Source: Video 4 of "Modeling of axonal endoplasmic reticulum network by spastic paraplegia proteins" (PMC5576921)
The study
Axons contain a network of endoplasmic reticulum (ER) tubules. The authors ask what reticulon and REEP proteins, ER membrane proteins with hairpin domains whose human relatives are linked to hereditary spastic paraplegia, do for axonal ER in Drosophila larvae.

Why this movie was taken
It is one of a set of photobleaching (FRAP) recordings in live, dissected third-instar larvae. These axons are from a triple mutant lacking Rtnl1, ReepA and ReepB (label in frame). The ER marker CG9186::GFP (greyscale, brighter means more marker) is driven by m12-GAL4 in two adjacent motor axons. Single panel, single confocal plane. Per the methods, a 12 × 4 µm region is bleached with a 488 nm laser, then imaged every 5 s for 200 s; a related video states 2 s of pre-bleach images. The opening frame has no clock; the last reads 200.0 s. White arrows were added by the authors. Scale bar 10 µm. Which end faces the cell body is not labelled.

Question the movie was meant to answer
How is ER label distributed along these axons, and what, if anything, happens to it in and around the bleached region over time?

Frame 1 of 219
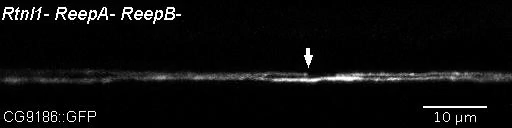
Two neighbouring motor axons run side by side here, each carrying smooth ER as a bundle of fine tubules along its length. CG9186::GFP sits in the ER membrane, so its signal reports where that membrane lies, although single tubules are too thin and crowded to resolve. Axonal ER is normally thought to be continuous over long distances, giving lipids, proteins and calcium signals a path far from the cell body. Rtnl1, ReepA and ReepB insert hairpins that help curve ER membrane into tubules; these axons lack all three, and the question is whether the network still holds together. Bleaching tests this: marker diffusing through connected membrane should refill the bleached stretch, whereas a break should block refilling from that side.

With no clock yet, this is probably the pre-bleach state. One axon carries strong, nearly unbroken label through the centre. In its neighbour, the ER label ends abruptly in a small bright spot at the arrow, and little signal is visible for roughly 4–5 µm before a second strand reappears beside the bright axon. This suggests an ER gap already present in the mutant. Tubules too sparse to detect, or an axon leaving the focal plane, could look the same.

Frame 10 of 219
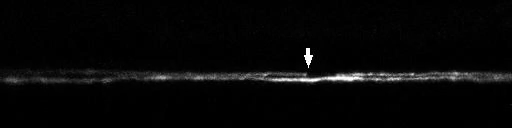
The ER in both axons holds its arrangement over this interval, and no stretch has lost its label, so the bleach has apparently not yet happened. In the axon with the suspected gap, the ER strand still ends at the arrow, and the few micrometres beyond it remain nearly empty before label resumes. The neighbouring axon still carries strong label straight past the same point.

A gap that keeps its place from frame to frame is unlikely to be a chance dip in a noisy signal, and the ER membrane shows no sign of growing across it. How long that stability has lasted is unclear: with no clock, and pre-bleach imaging probably covering only about 2 s, slow ER remodelling would not show. The brighter patches along the axons also stay put, probably marking places with more ER membrane, while the fine grain between them is mostly noise. Whether marker can cross the gap remains untested until the bleach.

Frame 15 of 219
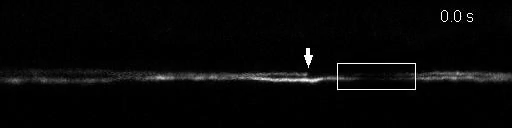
The laser has just bleached CG9186::GFP in both axons along the boxed 12 µm, and the clock now reads 0.0 s. The box begins at the far edge of the suspected ER gap, where label had resumed, about 4.5 µm beyond the cut-off strand. The ER membrane there is presumably still present; only its fluorescence has been destroyed, leaving both strands barely visible. In the gapped axon, the strand still ends at the arrow with its label intact.

The continuous axon keeps a fading tail of label inside the box at the end facing the gap, and its ER just outside that end has dimmed by about half. This fits marker exchanging through connected membrane during the bleach, though stray laser light could contribute. At the opposite end of the box both axons keep a faint tail, but the gapped axon keeps none at the gap-facing end.

The placement sets up the test, with the neighbour as a control. If the gap is a real break, the gapped axon should refill only from the far side of the box; the continuous axon should refill from both. Recovery cannot be judged yet.

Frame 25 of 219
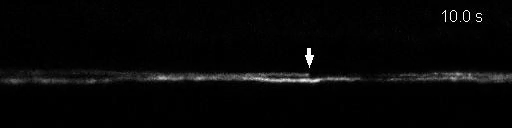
Marker is flowing back into the bleached ER, and the two axons are beginning to differ in where it enters. In the continuous axon, unbleached CG9186::GFP is returning from both ends: the tail on the gap side has brightened and reaches slightly deeper, while label from the far side now extends a few micrometres into the bleached stretch. In the gapped axon, faint label is returning from the far side only. Its strand still stops at the arrow, and the gap-side part of the bleached stretch remains nearly dark.

Movement of a few micrometres in 10 s, with the signal fading toward the middle, fits diffusion along connected membrane. New protein synthesis would be too slow, though tubules growing inward cannot be excluded. The one-sided entry is what a physical ER break would produce, but the gap-side label has farther to travel, so later frames must show whether it ever crosses.

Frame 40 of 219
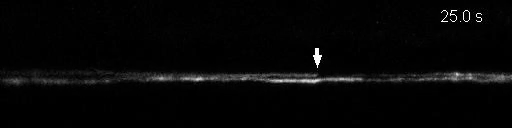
The ER in the gapped axon is now advancing into its gap. The cut-off strand's tip moves steadily by roughly a micrometre in 15 s, and the authors' arrow follows it, while bright patches and the bend in the neighbouring ER barely shift. Drift of the whole nerve is therefore unlikely. This corrects my treatment of the gap as fixed: its edge is mobile. The bright spot at the tip has faded as the strand extends, perhaps because accumulated membrane is being drawn out, though imaging also bleaches label.

In other cells, ER tubules extend by sliding along existing microtubules, usually pulled by motors such as kinesin-1, or by attaching to growing microtubule ends (PMC7090928); either could act here, as could a shift of the axon's contents. The movie cannot distinguish them.

In the continuous axon, faint CG9186::GFP now spans the dark middle of the bleached stretch, consistent with exchange through connected membrane. The gapped axon shows much weaker label, scattered as faint patches along the bleached stretch, and nothing detectable joins it to the tip.

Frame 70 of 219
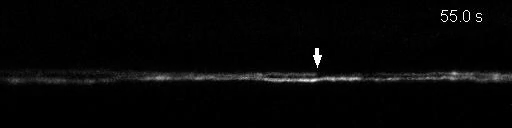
The cut-off ER strand has stopped advancing: over these 30 s its tip stays beside the nearly stationary arrow, apart from shifts too small to separate from jitter. The earlier movement was therefore a brief step rather than sustained growth. ER tubules in other cells also extend in bursts and pause; here the tip may have lost its pulling force, or a local shift of axon contents may have ended.

Meanwhile, CG9186::GFP keeps refilling the bleached ER. In the continuous axon, the dim middle has become a more even, connected strand, though still weaker than the ER near the gap. In the gapped axon, the far-side strand has become clearer and reaches farther toward the gap, but label just beyond the arrow remains almost absent. Slower refilling is what one open end would give, supporting a real break. Very sparse tubules, below detection, could still bridge it.

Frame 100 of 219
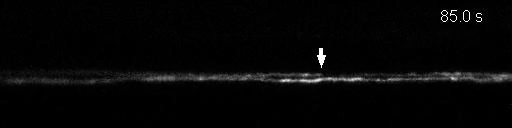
The cut-off ER strand creeps forward again in this interval, but only slightly. Its tip is steady until about 70 s, steps forward by 75 s, then holds or slips back a little. The bend in the neighbouring axon's ER drifts the same way, so some of this is shared movement of the nerve; the tip's own net extension is probably well under a micrometre. Stop-and-start motion like this could reflect brief pulling along microtubules, but sliding of axon contents would also fit.

The gap persists: label just beyond the tip is still nearly absent, while CG9186::GFP on the far side now outlines a more distinct strand. Marker still shows no detectable crossing after 85 s, strengthening the case for a real break.

In the continuous axon, the brightest ER stretch shortens from the end away from the bleached region. Marker may be spreading into depleted membrane, or ER may be rearranging; imaging bleach or a focus change could contribute.

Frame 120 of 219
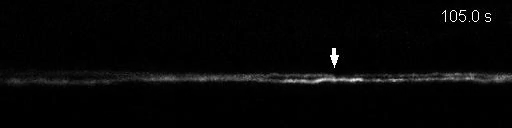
The cut-off ER strand resumes growing into the gap, and this time local extension is clearly separable from drift. The tip barely moves until 90 s, then advances about 2 µm by 105 s, the largest step so far. The bend in the neighbouring axon's ER stays nearly in place, and so does a small bright patch farther back in the same strand. This weakens my earlier suggestion that axon contents were simply sliding: the ER leading end is lengthening away from anchored membrane behind it.

The new portion is dim at first, as expected if only a few tubules lead the way. A pause followed by a burst fits microtubule-based pulling, though microtubules and motors are not labelled. Evidently ER can still elongate without Rtnl1, ReepA and ReepB.

The gap has narrowed to roughly a micrometre but is not visibly closed. CG9186::GFP remains very weak just ahead of the tip, so contact or fusion with the far-side ER is not yet shown.

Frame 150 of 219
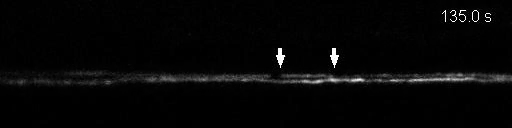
The gapped axon's ER now breaks a second time, about 9 µm behind the leading tip, in a stretch that was never bleached. The strand is still continuous at 110 s, dims at the authors' new arrow by 115 s, and by 125 s is a distinct gap about 1.4 µm wide. The tip-side edge pulls back until about 130 s, while the opposite edge stays put.

This recoil suggests the strand was under tension. In other cells Rtnl1 can itself cut elongating ER tubules (PMC6876568), but it is missing here; a strand with few tubules may have been overstretched, or an organelle may have pushed the ER aside. The tip barely moves, so its earlier lengthening may partly have been stretching. The segment between the gaps now looks isolated, though very sparse tubules could still connect it.

In the continuous axon, a brighter ER strand is advancing from beyond the bleached stretch toward the gaps. Its front covers about 8 µm between 115 and 135 s. A sharp front at that steady pace fits an ER tubule sliding along a microtubule better than spreading marker, and the gapped axon's ER shows no such front, so focus is an unlikely cause.

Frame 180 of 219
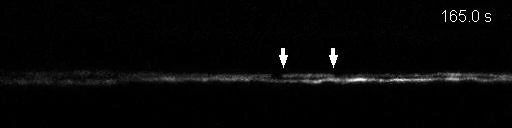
The isolated ER segment now sits still, while new ER arrives in the neighbouring axon. Its leading tip stays within about 0.3 µm of where it was, and its other end, at the second break, hardly moves. Whatever tension drove the recoil has apparently been spent, or the segment is held in place. Neither break visibly heals: a narrow dark notch still separates the tip from the far-side ER, and no strand is seen crossing the second gap. The segment keeps much of its CG9186::GFP, fitting membrane cut off from its surroundings, though undetected tubules remain possible.

In the continuous axon, the advancing ER strand keeps its pace of about 0.3 µm/s. It crosses the once-bleached stretch, reaches the bright ER at the gap-facing end by about 155 s, and by 165 s lies close to the first gap. In Drosophila axons, ER tubules are known to move both ways within an otherwise stable network (PMC7025499), and this looks like such transport, probably along microtubules. It brings label in bulk, so the late brightening of the bleached stretch is not diffusion alone. The stretch dims again in places by 165 s, perhaps as membrane moves on.

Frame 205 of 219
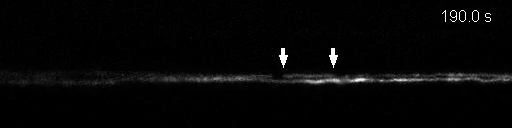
The ER of the gapped axon has settled into its broken state: over these 25 s neither break visibly heals, and the isolated segment neither grows nor retracts beyond jitter. The second break remains a clear dark gap about 1.6 µm wide. The first gap, just ahead of the tip, is harder to judge because the neighbour's bright ER lies so close, but no steady strand bridges it. The segment may be held in place by microtubules or other organelles.

ER tubules in other cells fuse through atlastin, so a gap this narrow that stays open suggests the ends are not meeting; fusion itself is not tested here.

In the continuous axon, the incoming ER strand keeps going. It passes beside the first gap by about 170 s and runs on for several micrometres alongside the isolated segment. Near the gap it lies next to the older ER and thickens the strand there, so at least two ER elements seem to share this axon, one sliding past the other. Such overlap would help keep the network continuous. Part of the bleached stretch behind the front dims again, as expected if membrane moved through rather than only filling in, although focus and imaging bleach also lower the signal.

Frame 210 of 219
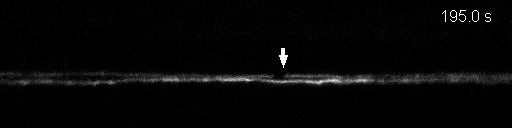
The first gap may have been bridged, which would rejoin the isolated ER segment to the far-side ER. At 190 s the segment's strand faded out at its tip; by 195 s label runs on past that point, and the authors have dropped the arrow that marked it. ER ends that meet could in principle fuse within one 5 s interval. However, the focal plane shifts in the same interval, and blurred neighbouring ER could fill so narrow a notch, so healing is possible rather than shown.

The second gap, behind the segment, stays open: its dark notch persists at the remaining arrow, with sharp ends, in a part of the nerve that is now better focused. The isolated segment is therefore still unconnected on that side.

ER on the side away from the bleached stretch regains sharp, bright label within 5 s in both axons, while ER in and beyond the bleached stretch blurs. That is too sudden and too widespread for diffusion, so the axons have tilted through focus. Some of the earlier fading behind the second gap was therefore focus rather than loss of ER, and recovery in the bleached stretch can no longer be read from brightness.

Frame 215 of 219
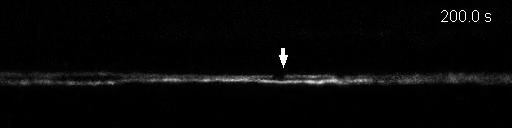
The ER of the gapped axon ends the recording still broken at the second gap: at 200 s a dark notch about 1.6 µm wide remains at the authors' arrow, behind the segment. Continuity at the first gap now looks less secure than it did at 195 s. The strand dims again just ahead of the tip, leaving a dark interval of about a micrometre before faint label resumes, so the apparent reconnection may have been a weak or transient link, or blur from the neighbour. The tip itself has not moved beyond drift. The neighbour's ER stays continuous past both gaps, though focus still blurs the once-bleached side.

Over the whole recording, the bleached ER in both axons recovered label, showing that CG9186::GFP moves through the membrane that remains, and in the continuous axon a moving ER strand added to it. Without Rtnl1, ReepA and ReepB, ER can still extend and travel along axons, but one axon had a long-lasting gap and developed another break, consistent with a sparse, fragile network. One recording cannot show how often this happens or prove that the missing proteins cause it.

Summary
Smooth ER normally runs along an axon as a few continuous tubules, through which membrane proteins can diffuse. Here, in two motor axons lacking Rtnl1, ReepA and ReepB, one ER strand stays continuous, while the other is interrupted for about 4.5 µm before bleaching. After the bleach (0 s), CG9186::GFP re-enters the continuous axon from both ends by 10 s. The gapped axon refills more weakly, visibly from the far side only. Its cut end advances in bursts, the largest about 2 µm at 90–105 s, for about 4 µm overall. At 115–125 s the same strand breaks again about 9 µm behind its tip, leaving an apparently isolated segment between two gaps.

In the continuous axon, a brighter ER strand slides in from beyond the bleached stretch from about 110 s. Its front travels some 25 µm at about 0.3 µm/s, crossing the bleached stretch and passing beside the original gap by about 170 s. At 200 s the newer gap is still open. The original gap looked bridged at 195 s, as focus shifted, but a dark notch was visible there again at 200 s.

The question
The movie answers this partly. ER label runs along both axons but unevenly: one strand is continuous with brighter and dimmer stretches, and the other is interrupted (frame 1). Bleached ER partly recovers in both. Entry is two-sided in the continuous axon and apparently one-sided in the gapped axon (frame 25), with still little label beyond the tip at 85 s (frame 100), supporting a physical break. ER around the bleached box also remodels: the cut end grows, a second gap opens (frame 150) and persists at 200 s (frame 215), and ER moves bodily through the continuous axon (frames 150–205), so late recovery there mixes diffusion with transport. Undetected tubules, focus shifts and imaging bleach prevent proof of discontinuity or reliable recovery rates. The paper's wild-type recording shows no comparable gap, but one recording of each genotype cannot establish the mutations' role.

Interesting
1. Extension precedes breakage. The tip's burst ends about 10 s before the strand thins behind it, and the tip-side edge then recoils by about 1 µm. Pulling at the tip may overstretch a sparse strand. Rtnl1 can cut elongating tubules in other cells (PMC6876568), but it is absent here, so another cause is needed. The sequence is fairly clear; the cause is a guess. Imaging microtubules alongside ER, inhibiting motors, or cutting strands by laser to measure recoil would test it.

2. ER travels along the continuous axon. The steady, sharp front is clear and absent from the gapped axon's ER, so focus is an unlikely cause. Its mechanism is a guess: probably a tubule sliding along microtubules. ER tubule transport in both directions is known in axons (PMC7025499). Such traffic may add overlapping tubules and so protect one axon from gaps that its neighbour develops. Sparse labelling, motor inhibition, and counting tubules by electron microscopy in many mutant and wild-type axons, including unbleached ones to check for light damage, would test it.

3. The original gap may briefly close. Label crosses it at 195 s, perhaps by ER fusion, so gaps could be transient. Confidence is low because focus shifts at the same moment and the notch is back at 200 s. Fast z-stacks, photobleaching across the new link, and atlastin loss would test it.

